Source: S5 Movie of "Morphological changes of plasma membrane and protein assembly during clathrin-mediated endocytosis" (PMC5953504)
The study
The authors combine high-speed atomic force microscopy (AFM), which scans the cell surface with a fine tip, with confocal microscopy to follow membrane shape and protein assembly during clathrin-mediated endocytosis in living COS-7 cells (monkey kidney, fibroblast-like).

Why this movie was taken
It is part of the tests of actin inhibitors on endocytic pits. Left panel: before adding cytochalasin B (cytoB), an inhibitor of actin polymerization, used at 2 µM. Right panel: after adding it. Both are grey-scale AFM images of surface topography, with no fluorescence channel; by AFM convention brighter is higher, though the paper does not state the grey scale. Horizontal streaks can be scanning artefacts (tip skipping). Cells were kept at 28 °C. Images were taken every 10 s; each image is stated as 6.0 × 4.5 µm. No clock or scale bar is visible in the frames seen. The time between drug addition and the right-hand recording is not given.

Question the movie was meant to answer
Does the behaviour of pits in the cell surface, including how long they last and how they close, differ before and after cytochalasin B?

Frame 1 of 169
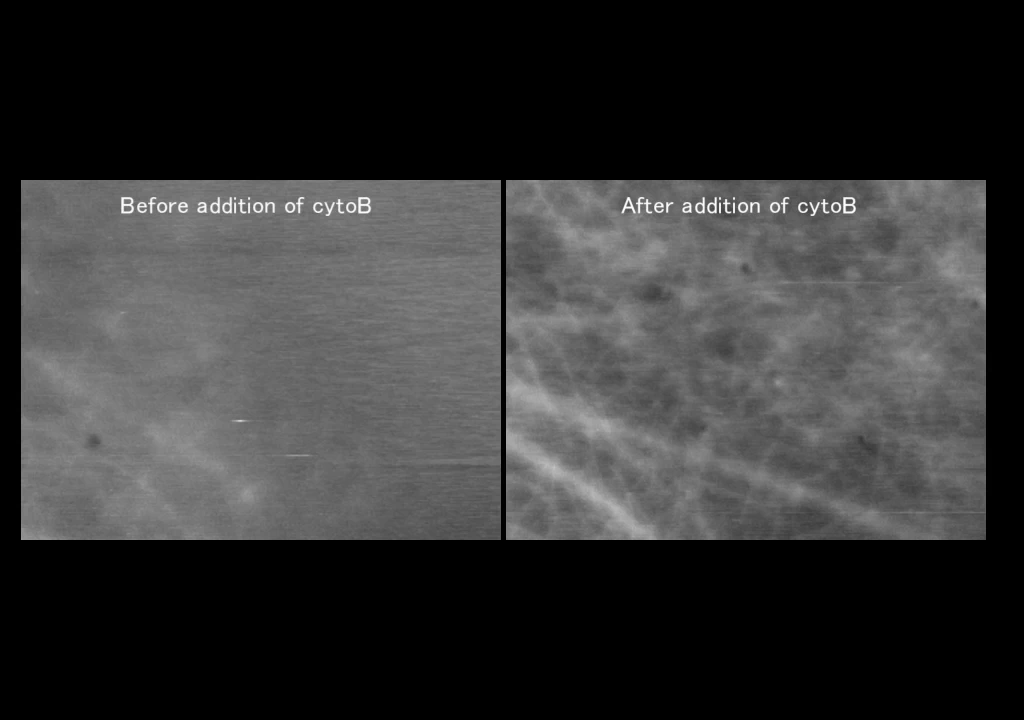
The dorsal plasma membrane of a living COS-7 cell is being traced here, a lipid bilayer resting on an actin cortex, where clathrin and its adaptors bend small patches inward to take up cargo. In mammalian cells generally, the coated pit deepens, dynamin cuts its neck, and branched actin polymerizing around it can help drive invagination, closure and scission, especially when membrane tension is high. Cytochalasin B caps filament barbed ends and blocks their growth, so the experiment asks whether pits still open, mature and close on schedule without new actin.

Before the drug, one distinct round depression about 150 nm across is present, the size expected of a clathrin-coated pit, although topography alone cannot identify its coat. A faint oblique ridge runs nearby, but much of this first scan is streaked, so the apparent smoothness of the membrane is probably poor tip tracking. After the drug, thick oblique ridges and a finer meshwork stand out, probably surviving actin bundles beneath the membrane, with broad shallow hollows between them. Because the untreated surface is badly traced here, this difference in relief says nothing yet about the cortex. Several dark depressions, roughly 120–190 nm wide, are candidate pits; one near the lower ridges is elongated, perhaps two neighbours. Whether any is opening, stalled or closing cannot be judged yet.

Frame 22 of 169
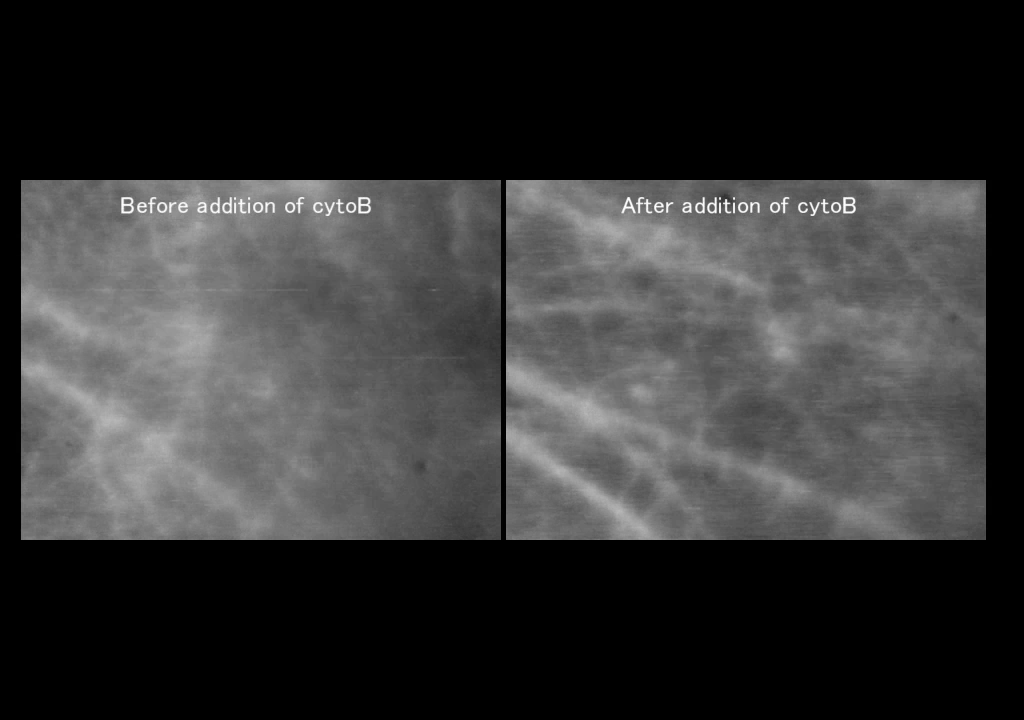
The membrane opens and loses small pits in both conditions, so 2 µM cytochalasin B has not stopped pit initiation over these 210 s, but the pits behave differently. Before the drug, the first pit gains a raised rim on one side at 30 s, is gone at 40 s and leaves a low mound at 50 s. Branched actin probably pushes membrane over the mouth: in COS-7 cells such bulges mostly disappear when Arp2/3 is inhibited (PMC10393992). Another pit, near the far edge of the field, stays for at least 70 s and is gone within about 130 s. Two more open later and hold without a gap for 60 s or longer, although the one beside the ridges has become shallow by 210 s.

After the drug, one site beyond the ridges holds a pit at about 30, 70–80, 130–140 and 180–190 s and is faint or flat in between. At least three other sites return in the same way, including one above the lower ridges. They are out of step with each other, so loss of tip contact across the whole field does not explain the gaps. Closure may be reversible, or favoured spots in the cortical mesh may restart.

The untreated cell also has two thick oblique ridges, probably stress fibres. They persist after the drug, as expected if stable, capped bundles depend little on new growth.

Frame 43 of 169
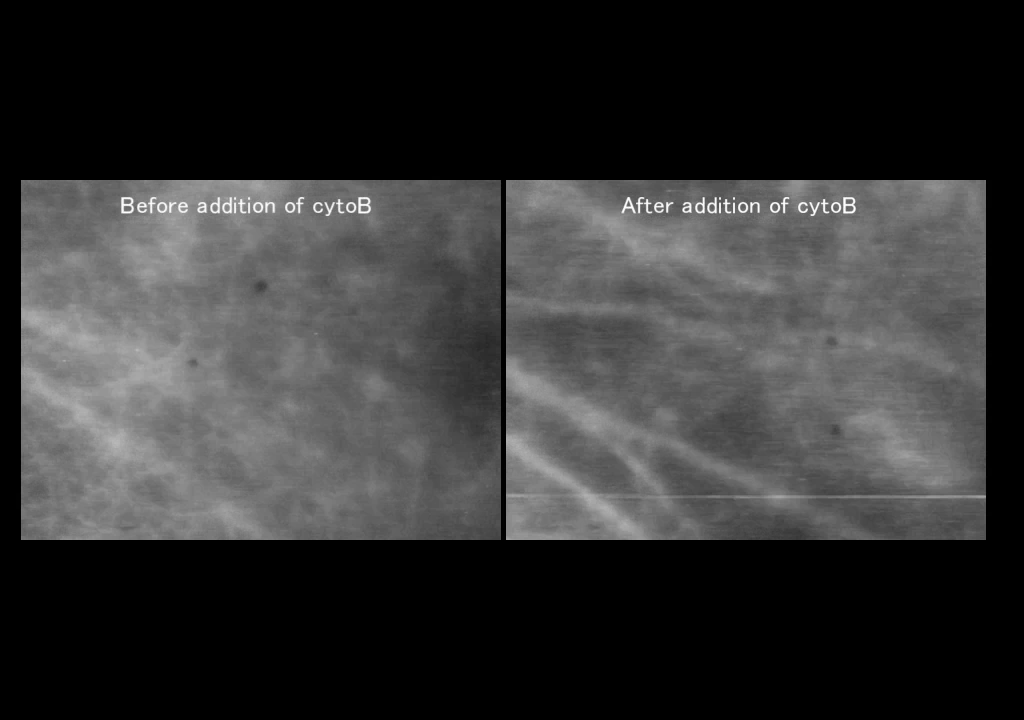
The untreated cell closes several pits once each, some under a small mound, while treated sites keep opening and shutting. Before the drug, the pit beside the ridges is gone by 40 s and the one low on the far side by 50 s, neither under a clear mound. Another, open by about 110 s, holds to 170 s and is gone at 180 s, also uncapped. A short-lived pit beside the ridges gains a one-sided rim at 160 s, gives way to a small mound at 180 s and is flat by 190 s, probably sealed by a local actin burst. Two further pits deepen through the final 30–40 s, as expected if a coat is bending the membrane further.

After the drug, one site between the ridges holds a pit at about 30, 60–80, 110–130, 160–170 and 200–210 s, so it reopens every 40–50 s. A faint low rise lies over it after the first two losses, yet the pit comes back, so this is not lasting closure. The site beyond the ridges also opens again at 50–70 s and is then lost. Each can be open while the other is absent in the same scan, which favours real local change over lost tip contact. Reversible closure fits best, though rapid reuse of a favoured spot would look alike.

Small mounds also rise, move and subside on the treated surface, and a broad swelling now borders the reopening site without covering the pit. They may be residual actin patches or organelles pushing from below.

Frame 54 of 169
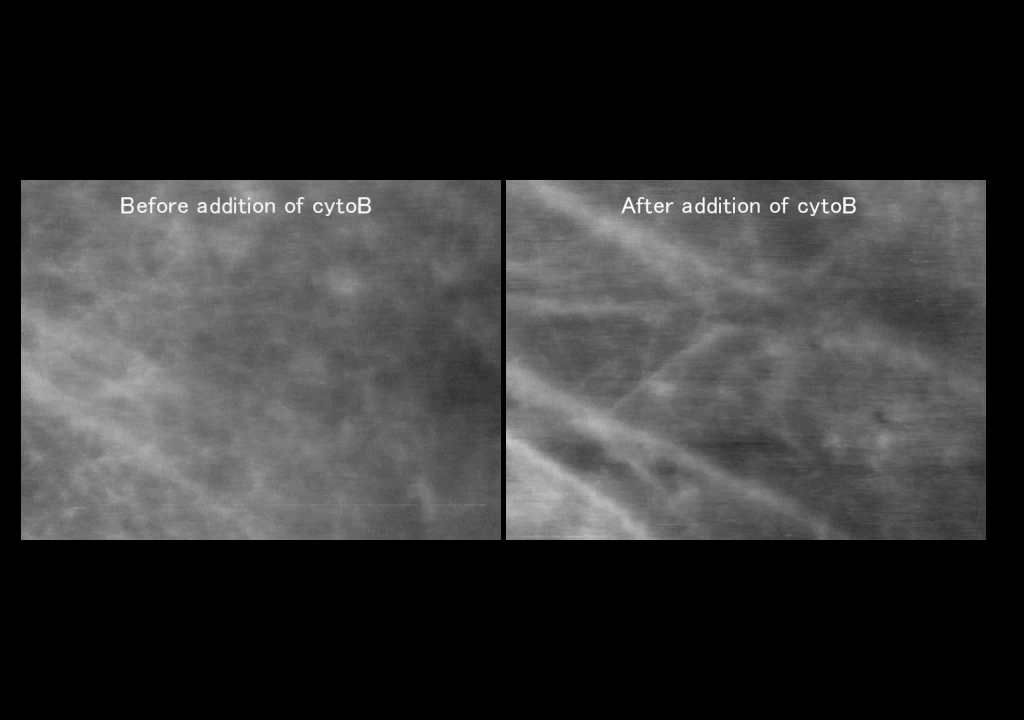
A difference in closure is now plain: untreated pits are sealed by a local swelling, while treated pits reopen. Before the drug, the pit near the ridges gains a rim at 10 s and is replaced by a mound at 20 s. The larger pit is still deep at 20 s and is replaced by a fainter rise at 30–40 s. A third, newer pit has a mound beside it from about 40 s; the swelling reaches its mouth at 70 s, covers it at 80 s and is low by 100 s. None of the three reopens in this interval. Branched actin pushing the membrane up and over the mouth probably causes this, though no actin signal is available here. In COS-7 cells, inhibiting Arp2/3 cuts closures with such bulges to about 20% (PMC10393992).

After the drug, the pit between the ridges is open at 0–10 s, shut at 20–30 s, open at 50–60 s, gone at 70 s and back at 90–100 s. The pit near the swelling vanishes after 20 s, reopens close by at 70–90 s and vanishes again, and a third pit farther out also returns. Such repeated returns favour reversible closure, as expected if new actin growth is needed to hold the membrane shut, although spots that quickly restart a pit are not excluded. Mounds still form in the drug, but none clearly covers a pit for good.

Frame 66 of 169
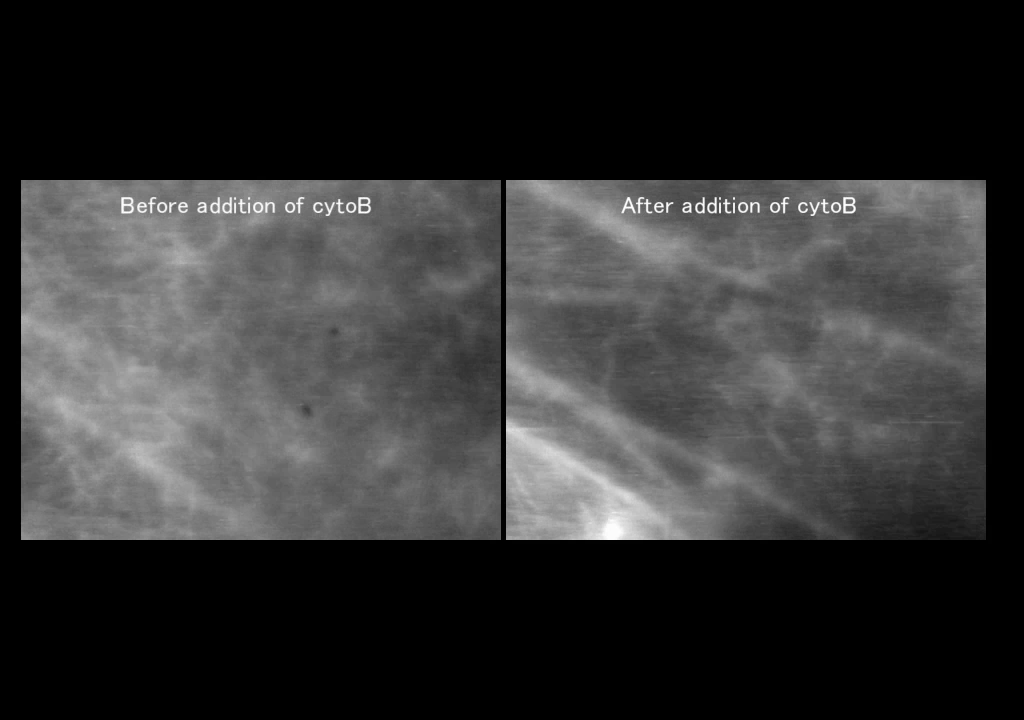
Treated pits continue to blink open and shut while untreated pits open more steadily, adding modest support for reversible closure under cytochalasin B. After the drug, the pit between the ridges shows at 20 s, is absent at 40 s, is back at almost the same place at 60 s, then is lost. The outer pit also returns after about 40 s without one. A lower pit does much the same, but its return is offset enough to be a neighbour. A mound sits beside the central pit when it reopens but never visibly covers it, so a mound alone doesn't mean sealing.

The thin strand bridging the treated ridges breaks up from about 40 s and is lost by 80 s, while the thick ridges persist. It is probably a fine actin bundle shrinking without barbed-end replacement, though sinking from tip contact is possible. A swelling rising beside the lowest ridge may be an organelle.

Before the drug, one pit opens by 80 s and holds through 120 s, and a second deepens nearby; neither has yet closed.

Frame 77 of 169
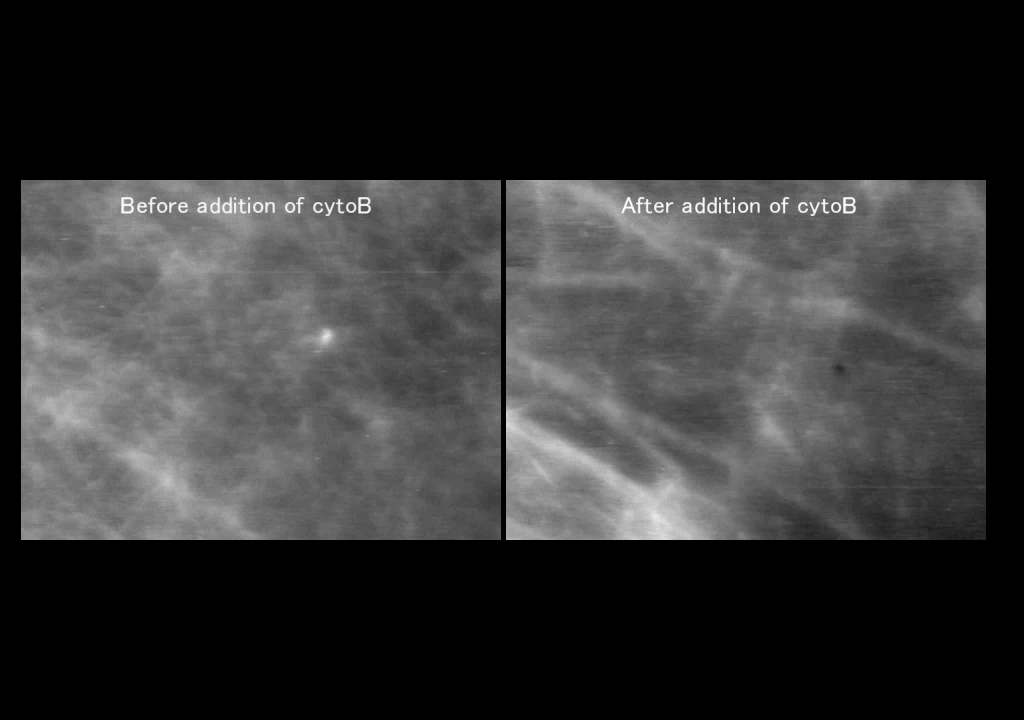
The untreated membrane closes two pits, and a compact mound rises at each site. The pit nearer the thick ridge first disappears at 10 s, is faint at 20 s and deepens again to 70 s, so a gap of one or two scans can occur without the drug. It is gone at 80 s with nothing over it, and a mound stands in its place at 90–100 s and has subsided by 110 s. Its neighbour narrows at 90 s beside a growing rim and is capped at 100–110 s. This strengthens the link between swelling and closure, probably a brief burst of branched actin late in the pit's life. At the first site, though, the mouth was lost a scan before the mound was seen, so the mound may follow closure as well as cause it. Neither actin nor scission is visible.

Under cytochalasin B, pits still form, but no mound caps one. One site holds a pit at 20 s, lacks it at 30–40 s, shows it at 50–60 s, loses it and has it again at 90–100 s, a cycle of about 40 s, as expected if closure does not hold. An outer pit blinks likewise at 30 and 60 s, and the fresh pit at 110 s lies on the path along which that site has been drifting, so it is probably the same one.

A fine strand again joins the treated ridges, near where the earlier one broke, and is clear until about 80 s, so the mesh still remodels.

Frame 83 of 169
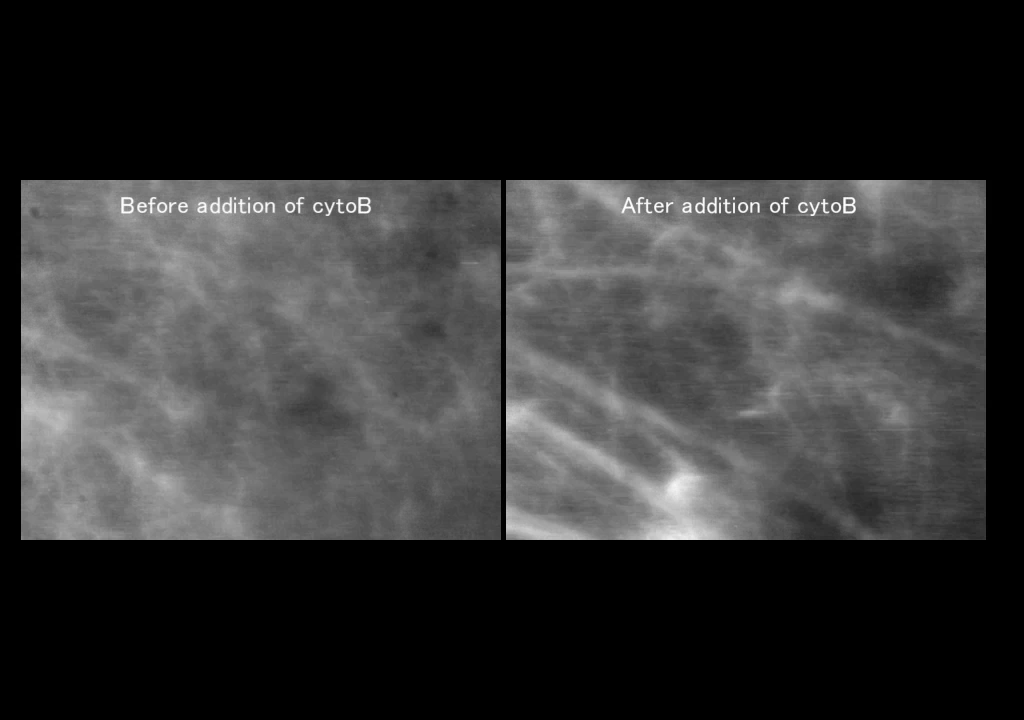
The untreated cell completes the closure it had begun: the mound over the capped pit is still strong at 10 s, shrinks at 20 s and is gone by 30 s, and no pit reappears there through 60 s. The membrane therefore stays shut once the mound has subsided, as expected if a short-lived branched-actin patch helped seal the pit and then disassembled, although scission itself is not visible. A small new pit is present near the far corner by 60 s; the broad, shallow hollows elsewhere are probably cortical undulations.

Under cytochalasin B, the pit between the ridges is lost by 10 s, returns at nearly the same place at 40–50 s, and is lost again at 60 s. No mound covers it, which again favours reversible closure, though rapid reuse of the site remains possible.

The swelling on the lowest ridge becomes more compact and prominent by 20 s and persists. Because a finer strand meets the ridge there, it could be an actin aggregate, which cytochalasins induce in other cells, as well as an organelle.

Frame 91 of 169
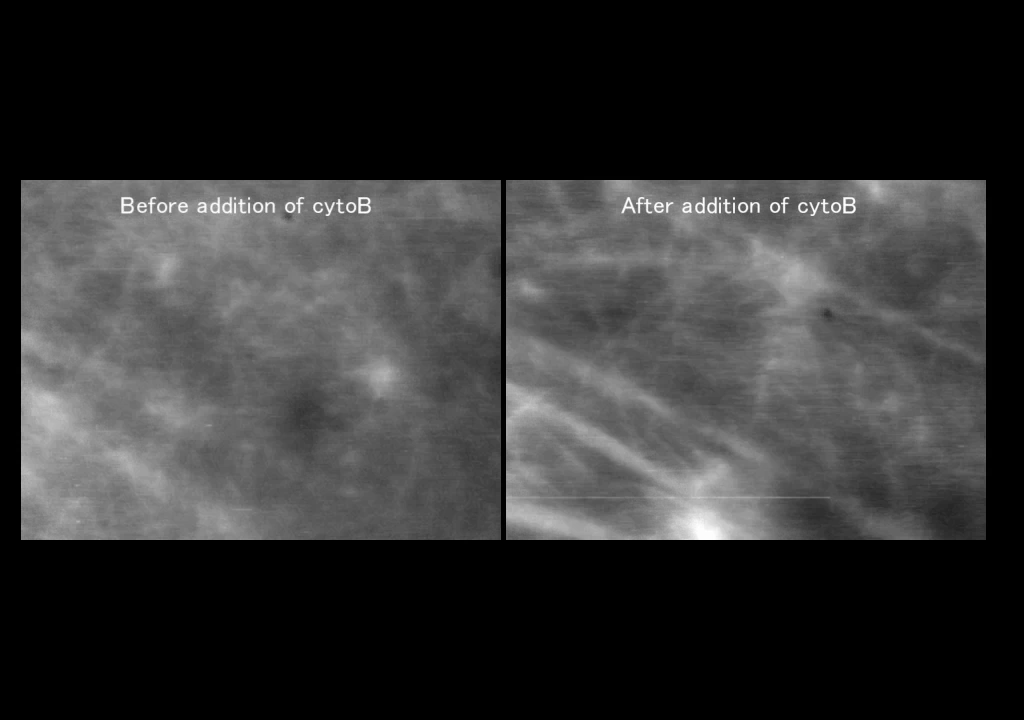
The untreated membrane now shows that mounds and pit closure are not strictly coupled. A mound begins to rise by 10–20 s beside a broad hollow, becomes compact and prominent by 50 s and persists at 80 s, and a second is clear by 70 s, yet neither site held a distinct pit beforehand. Meanwhile the far-corner pit closes by 50 s and another beside the lower ridge by 80 s, neither under an obvious mound. Mounds may therefore also be actin patches or organelles unrelated to endocytosis, though a pit too narrow for the tip could have been missed. A new pit has opened at the edge of the field by 50 s and remains.

Under cytochalasin B, a pit just below the upper ridge is distinct at 20–30 s, absent at 40–60 s, distinct at 70–80 s at nearly the same place and uncapped throughout. It continues the slow drift of the site that has opened every 40–50 s since much earlier, so it is probably the same site. This again fits reversible closure, or rapid site reuse. The compact swelling on the lowest ridge flattens into a fork by 70–80 s, so it was not a stable aggregate.

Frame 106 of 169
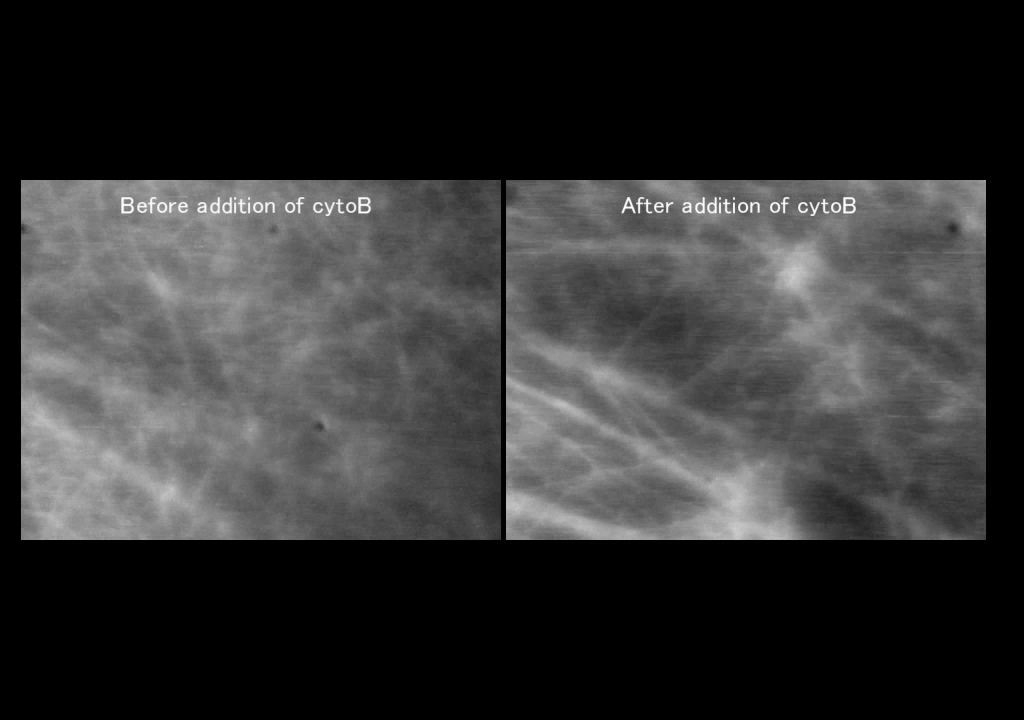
Both membranes keep opening pits, but this interval weakens the contrast between them. Under cytochalasin B, the pit below the upper ridge is gone by 20 s and isn't seen again through 150 s, so treated closures can hold. A broad dip between the ridges at 120 s has flattened by 150 s, when a distinct new pit has opened in the far corner. In the untreated cell, a pit at the field edge fades by 50 s, is missing at 70–120 s and is back by 150 s at the same site, so reopening or site reuse is not unique to the drug. A steadier untreated pit opens by 90–100 s and remains at 150 s, when a small bright rim has appeared on one side of its mouth.

The compact untreated mound flattens within 20 s to a lower, elongated rise that lingers to about 100 s, and the steadier pit opens at its edge. Such a loss of height suits a disassembling actin patch better than a rigid resident organelle, and the cortex there may stay primed for new pits.

In the treated cell, fine strands form a branching mesh between the thick ridges by 150 s, probably existing filaments being rebundled or residual polymerization. A compact swelling on the upper ridge persists and could be an actin aggregate.

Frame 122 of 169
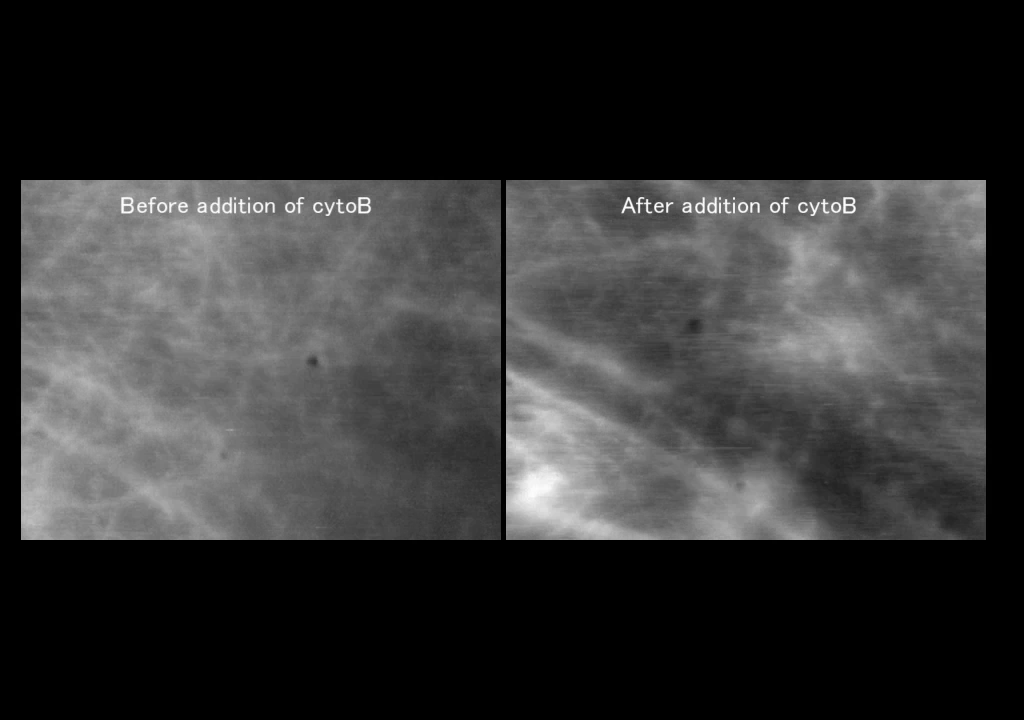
The untreated cell now caps two more pits, while treated pits blink without a cover. The steady untreated pit carries a bright rim on one side from 10 s, and at 50 s it is gone, with a low rise in its place. At the same time the edge pit, still deep at 40 s, is replaced by a mound that fades by 70 s. Both orders, rim then loss and loss under a mound, fit late branched actin pushing membrane across the mouth. Another pit, roughly 150–200 nm from the first site, opens by 70 s, deepens and is gone by 130 s with no mound over it, so capping is not universal. A third, open from about 70 s, is still deep at 160 s. The edge region opens a new pit at 100 s that is lost at 160 s, and a faint pit appears beside the ridges by 150 s.

Under cytochalasin B, the corner pit is gone by 10 s. A pit beside the broad swelling is open at 30 s, faint at 40 s, back at 50 s, lost, open again at 80 s and gone at 90 s, and at each loss the swelling's edge still lies clear of it. Residual actin therefore did not visibly cap it. A pit on the swelling's far side also shows only at 60 and 100 s. A new pit opens beyond the upper ridge by 160 s.

The compact swelling farther out weakens by 110 s, arguing against a stable aggregate there. The mound rising beside the lowest ridge from about 70 s is probably an organelle or cytoplasm pushing up beneath a remodelling cortex.

